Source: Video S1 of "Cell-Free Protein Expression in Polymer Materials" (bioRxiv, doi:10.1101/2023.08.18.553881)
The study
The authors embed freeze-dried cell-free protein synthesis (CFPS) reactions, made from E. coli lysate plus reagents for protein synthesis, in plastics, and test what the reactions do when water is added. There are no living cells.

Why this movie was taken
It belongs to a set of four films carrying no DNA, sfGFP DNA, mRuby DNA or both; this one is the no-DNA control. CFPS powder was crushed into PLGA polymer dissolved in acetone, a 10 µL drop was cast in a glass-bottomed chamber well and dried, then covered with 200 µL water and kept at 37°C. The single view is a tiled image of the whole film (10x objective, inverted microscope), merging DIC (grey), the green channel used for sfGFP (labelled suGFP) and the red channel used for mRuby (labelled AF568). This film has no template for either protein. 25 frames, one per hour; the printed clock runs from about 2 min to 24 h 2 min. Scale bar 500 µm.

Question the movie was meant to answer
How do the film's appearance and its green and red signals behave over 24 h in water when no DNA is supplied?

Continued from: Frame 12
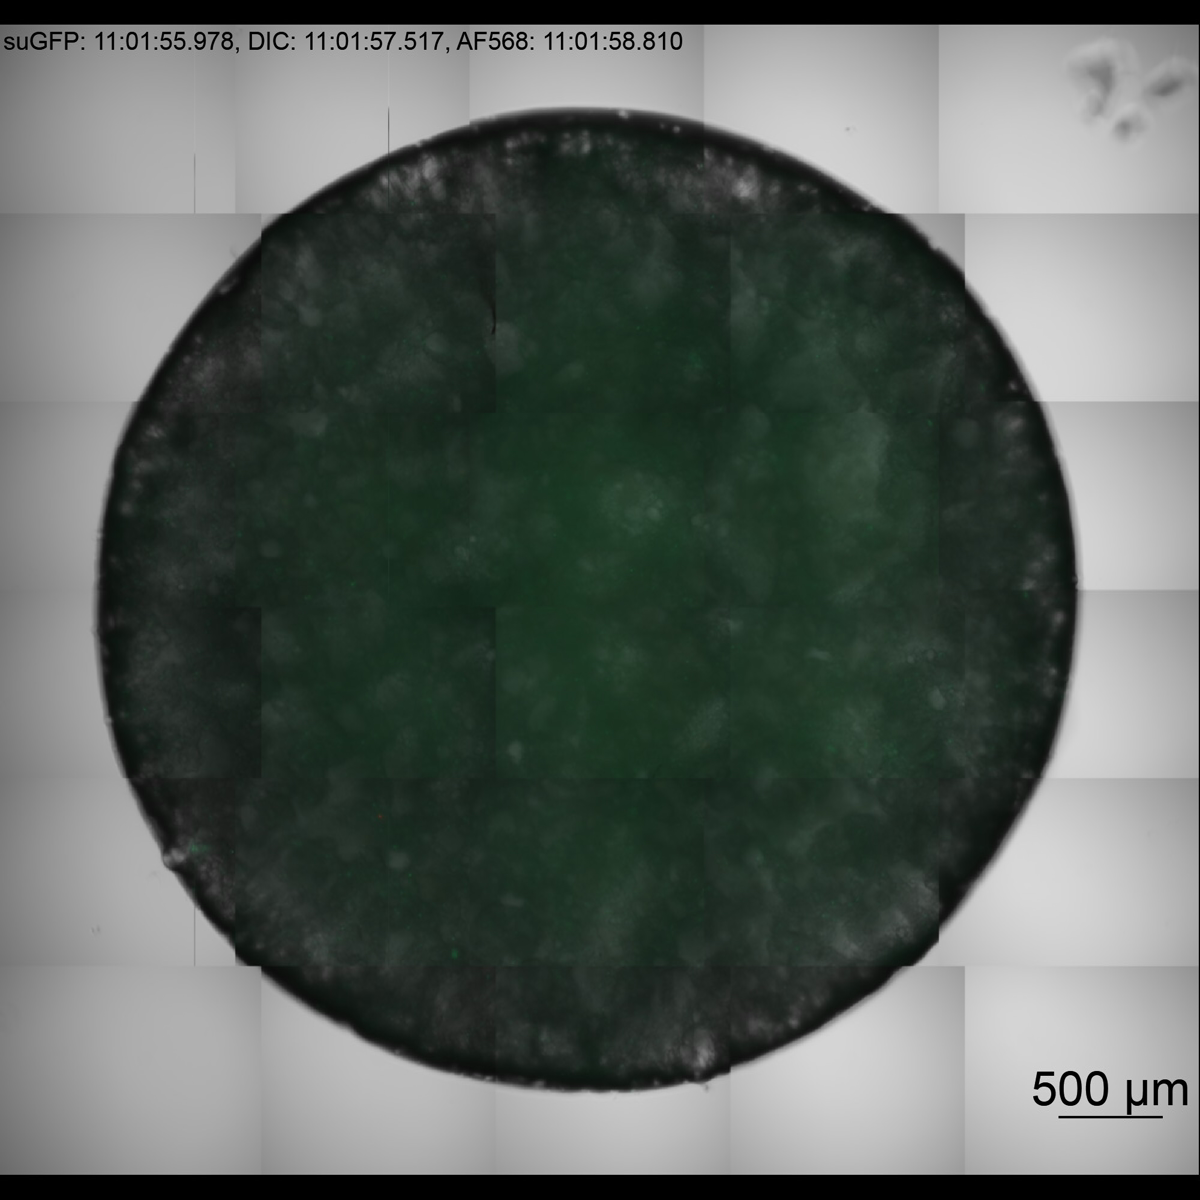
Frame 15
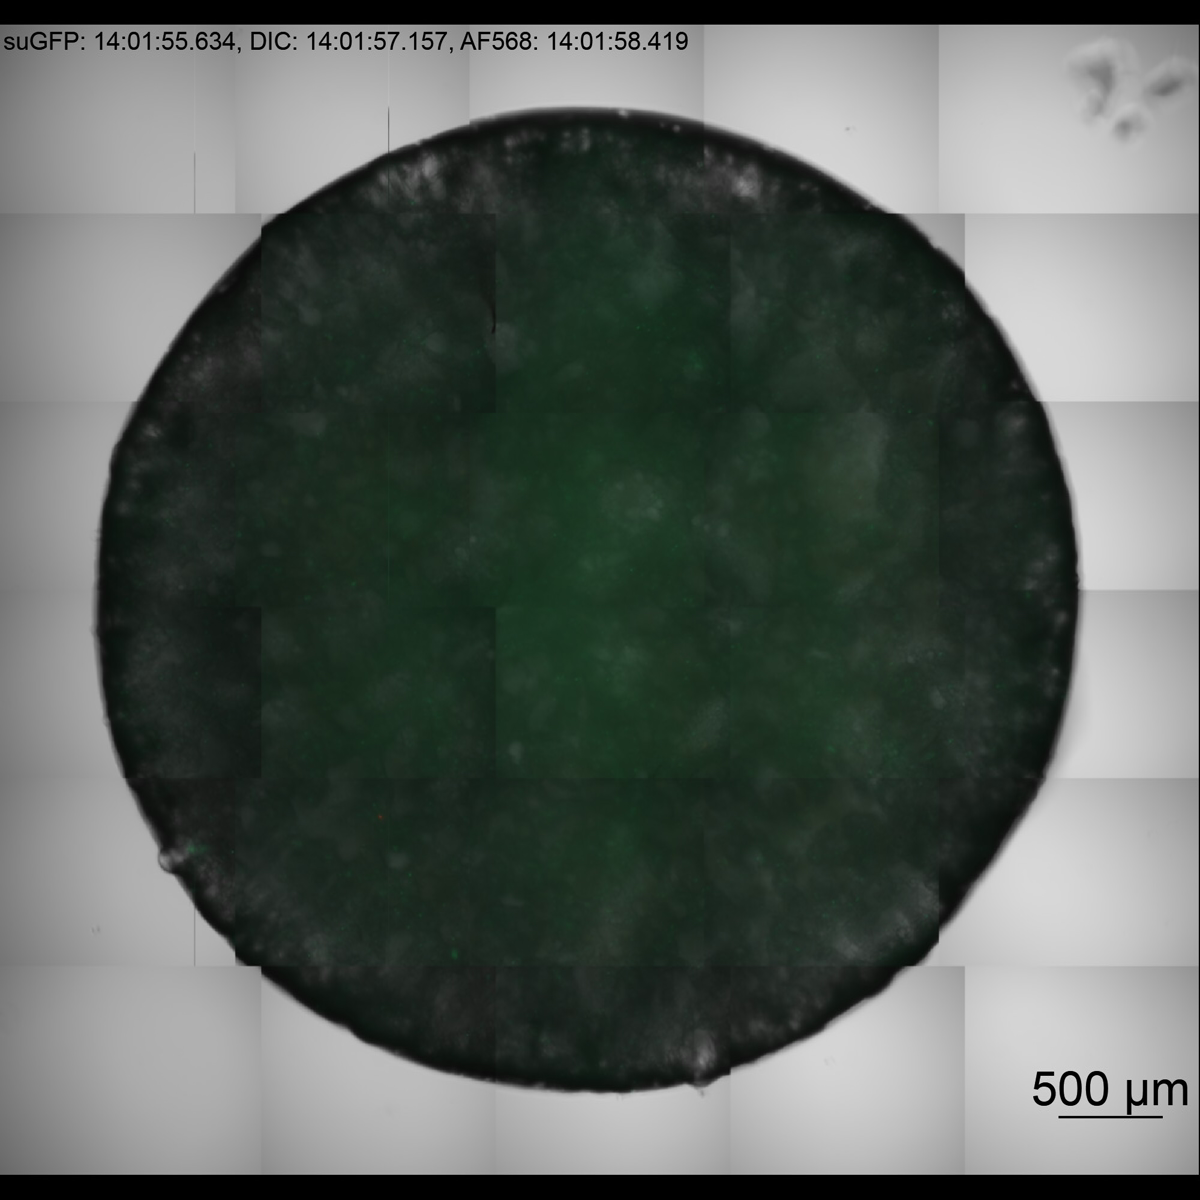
The film's sfGFP-channel background stops its fast rise and is left concentrated in the core. The central zone gains a little more until thirteen hours and holds at fourteen, while the haze toward one side weakens slightly. My oxidised-flavin idea could explain a brighter core but not the fading beside it. Soluble fluorophores probably leach faster near the margin, where the path to water is shorter, while the core retains more. A change in film thickness or focus could give a similar pattern. With no template, none of this can be taken as sfGFP. The mRuby channel starts a very faint, diffuse rise across the interior while the sfGFP-channel signal is nearly level, so bleed-through from that signal is not enough to explain it; slow formation of other autofluorescent products is possible. Fine sfGFP-channel specks also become more numerous since eight hours and keep fixed positions, perhaps aggregating lysate protein.

The margin keeps giving way. The two bulges nearly double their reach, to about 30 µm, and from twelve to thirteen hours a faint shadow appears beside the film on the fading side. Water-softened PLGA may be yielding locally to internal pressure or lifting slightly from the glass. The overall diameter and internal compartments barely change, so this is not renewed bulk swelling.

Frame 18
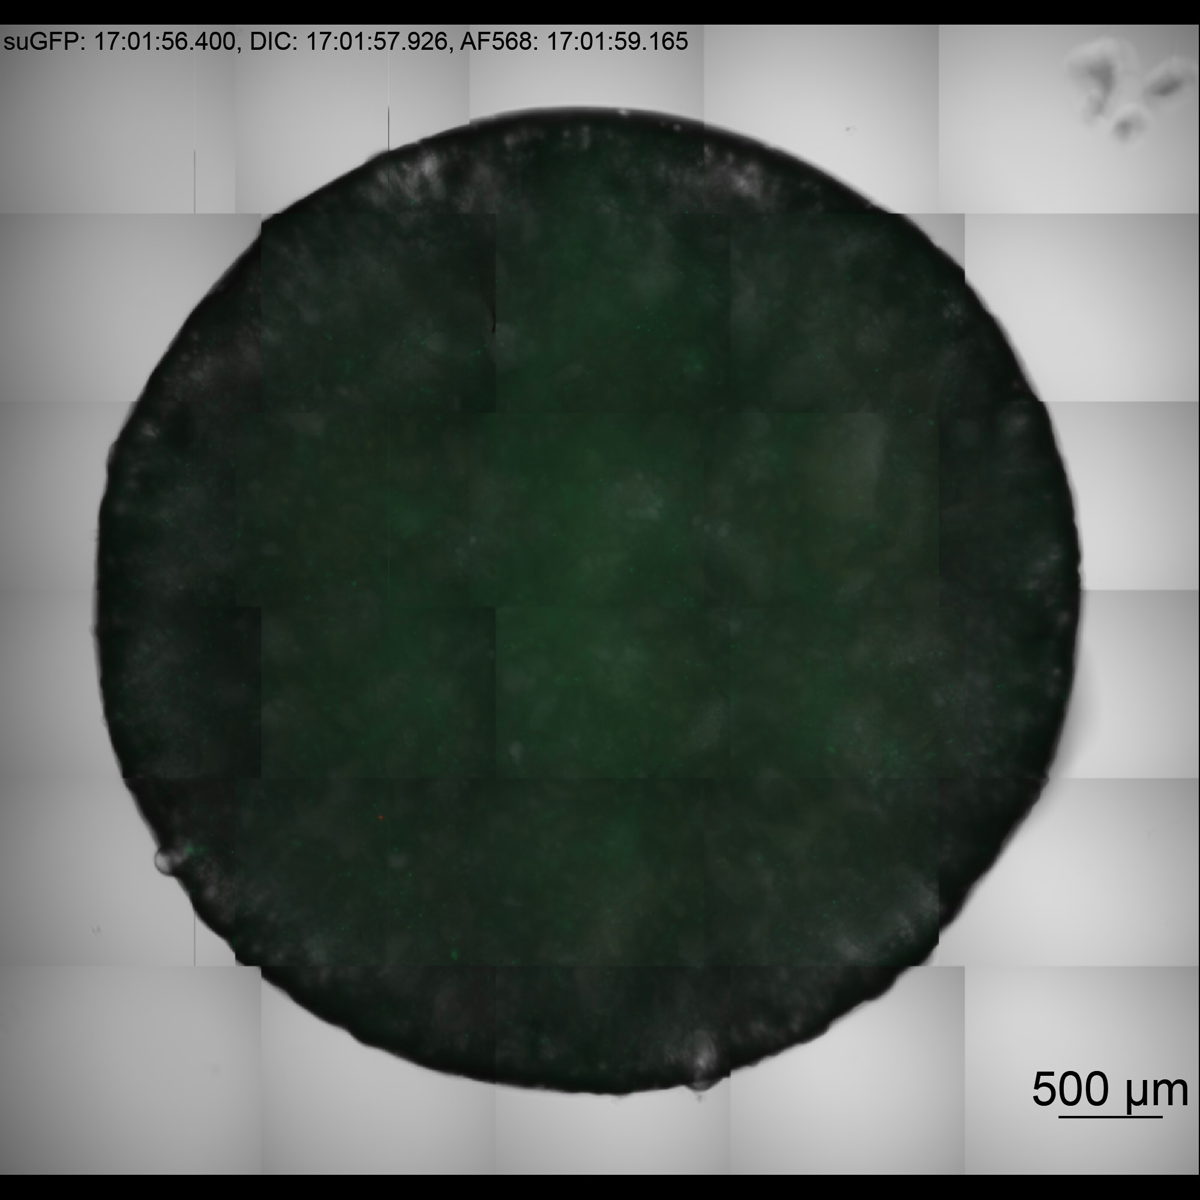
The film's softened polymer edge is slowly deforming and has begun to creep outward while its interior settles. Hour by hour, the lower margin becomes more scalloped, the two bulges reach about 45 to 50 µm beyond the neighbouring edge, and the shadow beside the film widens and darkens. The diameter gains only about 15 µm, roughly 0.3%, so local yielding dominates over bulk swelling. Water is known to plasticise PLGA, bringing its softening temperature near 37°C. Thin walls over near-edge pockets could therefore creep outward under remaining osmotic pressure, or the rim could be relaxing and lifting from the glass. PLGA usually erodes over days to weeks, so loss of polymer is a less likely cause.

Inside, the compartments stay in place but fade further, consistent with continued clouding. The sfGFP-channel haze stops building and dips by a few per cent in the core. Leaching, fluorophore loss or added scatter could now offset any flavin oxidation. The mRuby-channel tint keeps rising and is not confined to one area: it is spread through the interior, strongest in the core. This film has no mRuby template, so I read it as drifting autofluorescence.

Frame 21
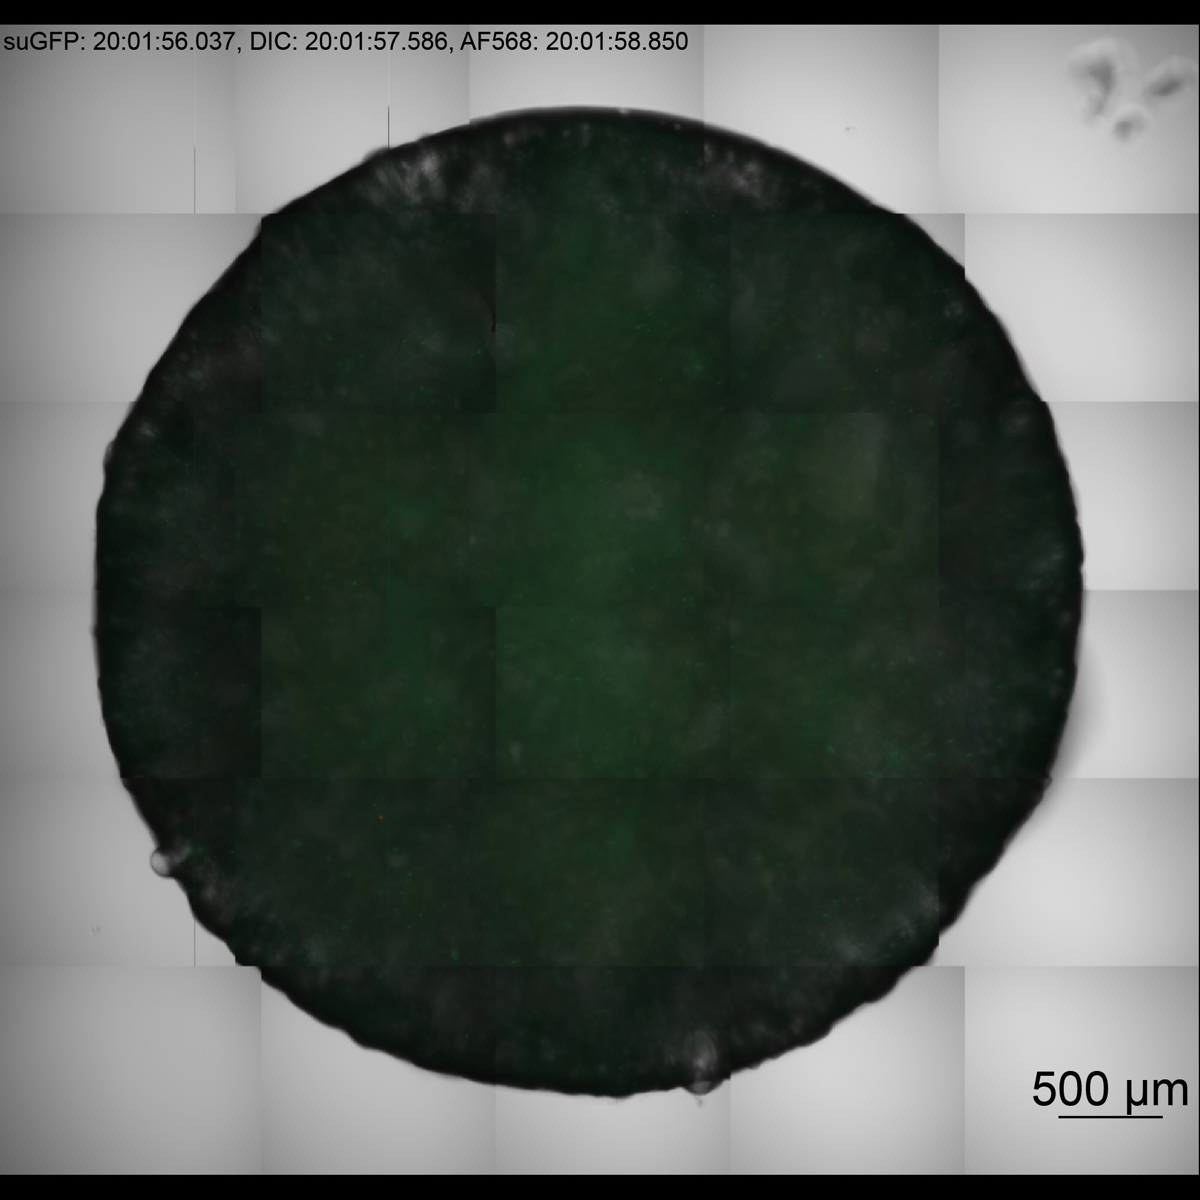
The film keeps creeping at its water-softened rim while its interior drifts slowly. Over the three hours both bulges push out by roughly another 10 µm, the scallops deepen, the neighbouring shadow grows darker, and the diameter gains about 17 µm, a little more than in the previous three hours. The remaining pale compartments stay in place and no fragments are lost. Slow outward movement concentrated at the edge fits plasticised PLGA yielding over near-edge pockets or relaxing from the glass, though one focal view cannot separate these. The film also continues to darken, most near the rim, so clouding of the polymer has not finished.

The sfGFP-channel haze stays centrally weighted and nearly level, ending a few per cent above its seventeen-hour value. Whatever brightened the lysate earlier has largely run its course, or is balanced by leaching and scatter. The mRuby-channel tint, however, continues its slow, diffuse climb through the interior. It has no template here and no abrupt onset, which favours accumulating autofluorescence over expression. By twenty hours, neither channel has shown a strong, reporter-like increase, but neither baseline is fixed.

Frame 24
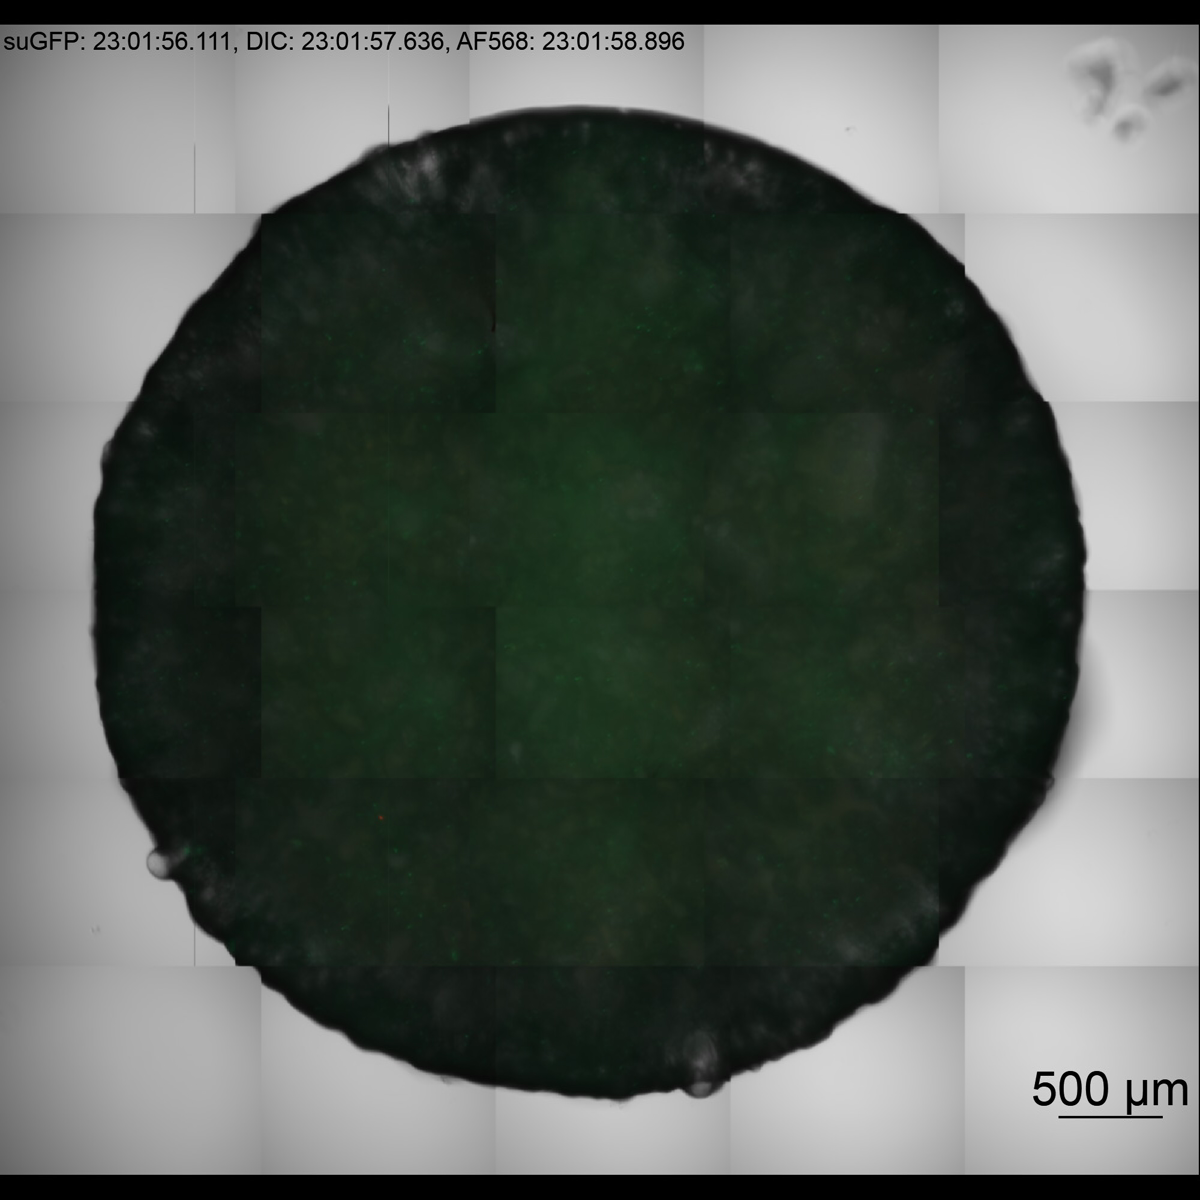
The softened PLGA rim keeps creeping outward, and the film's two background signals drift slowly upward. From twenty to twenty-three hours the scallops sharpen, now on both sides as well as along the lower margin, the bulges gain several micrometres more, and the neighbouring shadow darkens. Because the waviness is no longer confined to the lower margin, near-edge pockets alone explain it less well. The plasticised rim is also expanding: the diameter gains about 17 µm, or 0.4%. If the glass holds the film while its edge expands, the edge would ripple. Interior compartments do not move, so the expansion is at the periphery, and no fragments detach.

The interior darkens a little further. The sfGFP-channel haze remains weak and central but rises by about 5% in small, steady hourly steps, and the mRuby-channel tint keeps building across the interior. The control's late background is therefore a slow drift, not a flat plateau; dying metabolism, fluorophore chemistry or polymer change could each supply it. Silence without template still cannot tell whether the ribosomes and polymerase remain competent.

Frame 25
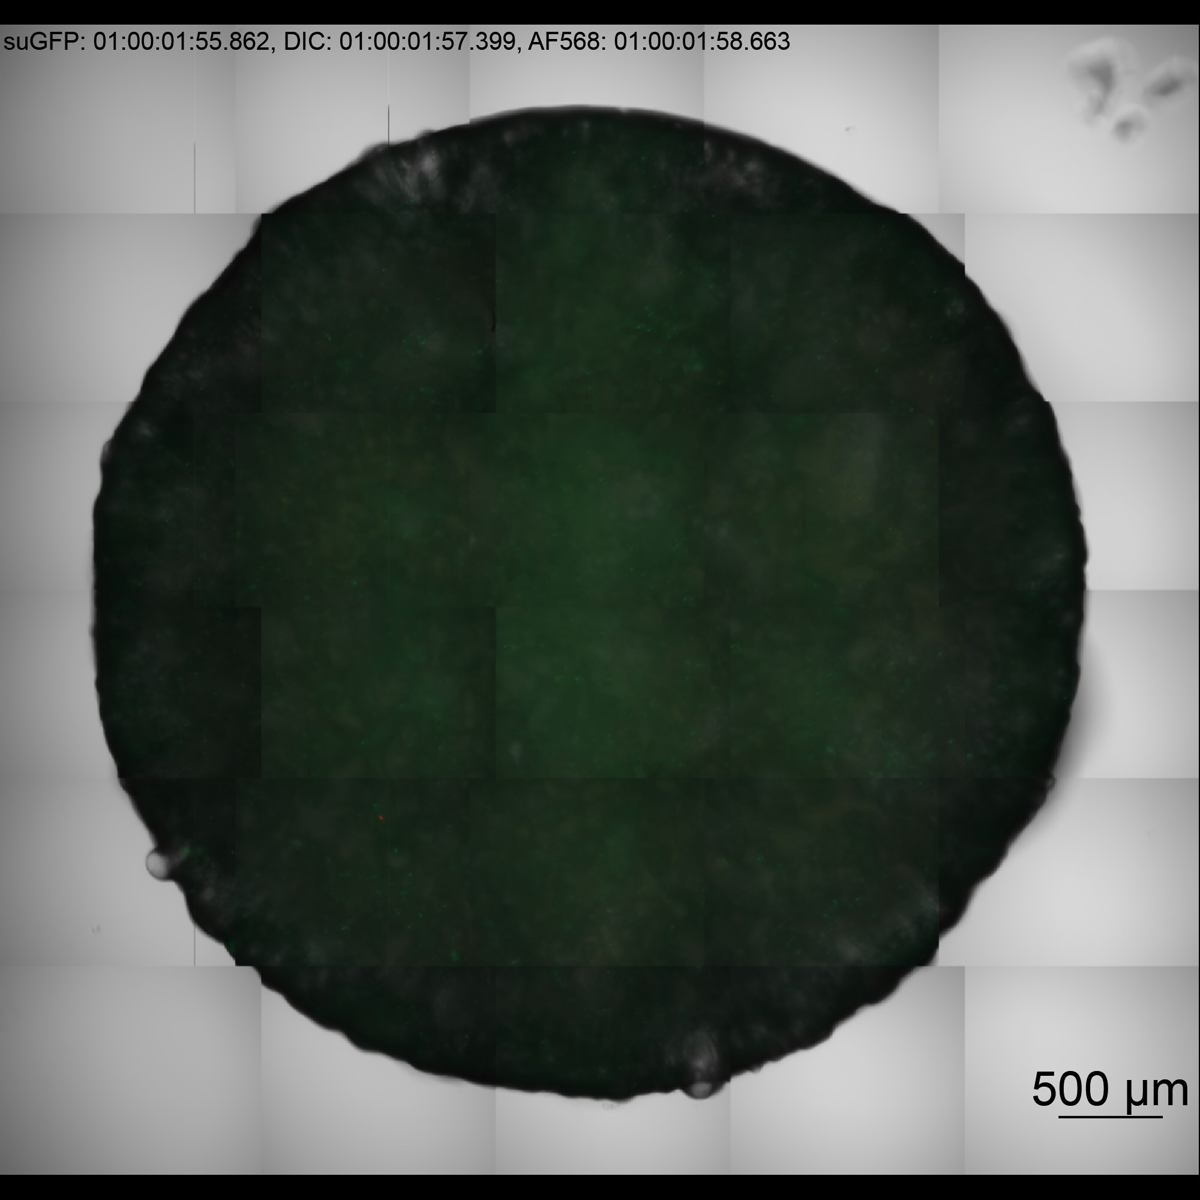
The film changes very little in the last hour, but it ends the day drifting rather than at a true plateau. The scalloped rim and two bulges keep their shapes, with the edge advancing by only about 2 µm, so the softened PLGA is probably still creeping. The polymer still encloses its contents as one piece, with no fragments shed.

The sfGFP-channel haze stays weak and central, and the mRuby channel shows isolated specks and the same faint tint spread through the interior; each is marginally stronger than an hour ago. Most of the fine sfGFP-channel specks keep their positions between the two hours, so they are real particles held in the film rather than noise or drifting grains. They are about four times as numerous as at eight hours, which suggests that lysate material is slowly aggregating or settling into focus.

Over 24 hours, then, water alone swelled the interior, displaced trapped gas, clouded the film and rippled its edge, while the lysate gave a drifting sfGFP-channel background and a fainter mRuby-channel one. A rise in a DNA-loaded film would need to exceed those drifts to count as expression.

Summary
This film holds dried E. coli lysate, with ribosomes, translation factors and metabolic enzymes, inside PLGA. Water should dissolve the powder and let these parts meet, but without a template they can make neither reporter. In the first hour, pale compartments filled the interior, probably because solutes in the grains drew in water osmotically while the polymer softened. This slowed by two hours. Trapped bubbles, as I read the dark rings, shrank from the first hour; most were gone by five hours and the last central ones by seven, often leaving pale cavities that had probably filled with liquid. The polymer kept clouding to the end, probably as fine pores formed. The sfGFP-channel background fell by about half in the first hour, crept up from about three, rose fastest between eight and eleven, levelled off at thirteen to fourteen, and edged up again late. The mRuby-channel background rose slowly and diffusely from about eleven hours. Two bulges began between eight and eleven hours and reached 60 to 75 µm; the rim then rippled, and the diameter grew about 2% from one hour to the end, mostly late, while the film stayed whole.

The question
The movie answers this clearly for appearance and partly for fluorescence. The film clouds and darkens, replaces its gas and later ripples at its edge, as the 2 min, 5 h, 20 h and 24 h frames show. Neither channel is flat. The sibling films give scale, if their display settings match: the sfGFP film rises from two hours and peaks near nine at about three times this control's late level, then fades until the control is about half as bright at 24 h. The mRuby film climbs steeply from ten hours to roughly seven times this control's final mRuby-channel level. Early sfGFP and mRuby expression therefore stand out, but late sfGFP readings need this background subtracted. Merged channels, tile shading and changing scatter make these values approximate, and one film cannot show variation. Silence here does not show that the machinery works; the DNA-loaded films do.

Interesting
First, the core's sfGFP-channel background rose without template. Lysate flavins may have become oxidised as metabolism slowed, while margins leached. The mRuby film, which also lacks sfGFP template, shows a smaller rise at the same hours, favouring lysate chemistry, but trace sfGFP template remains possible. Fixed sfGFP-channel specks also multiplied about fourfold from eight hours, perhaps aggregating protein. Emission spectra, controlled oxygen, and lysate-free or heat-killed films would test this.

Second, bubbles vanished last in the centre, and several left pale cavities. Gas probably dissolved and liquid replaced it; I am fairly confident of the loss, less of the refilling. Bubbles could also supply oxygen, which sfGFP and mRuby need to mature. A dye in the water, an oxygen sensor and degassed films would test both ideas.

Third, the rim formed scallops and rounded bulges. In the film with both DNAs, a similar bulge fills with strong mRuby signal, so such bulges can be pockets of working reaction pushing out through softened PLGA. Osmotic pressure may drive them, while the scallops may come from a rim expanding on glass that holds the film. Adding sucrose to the water should reduce osmotic bulging, an unattached film should ripple less if the glass constrains it, and side-view imaging would reveal lifting.

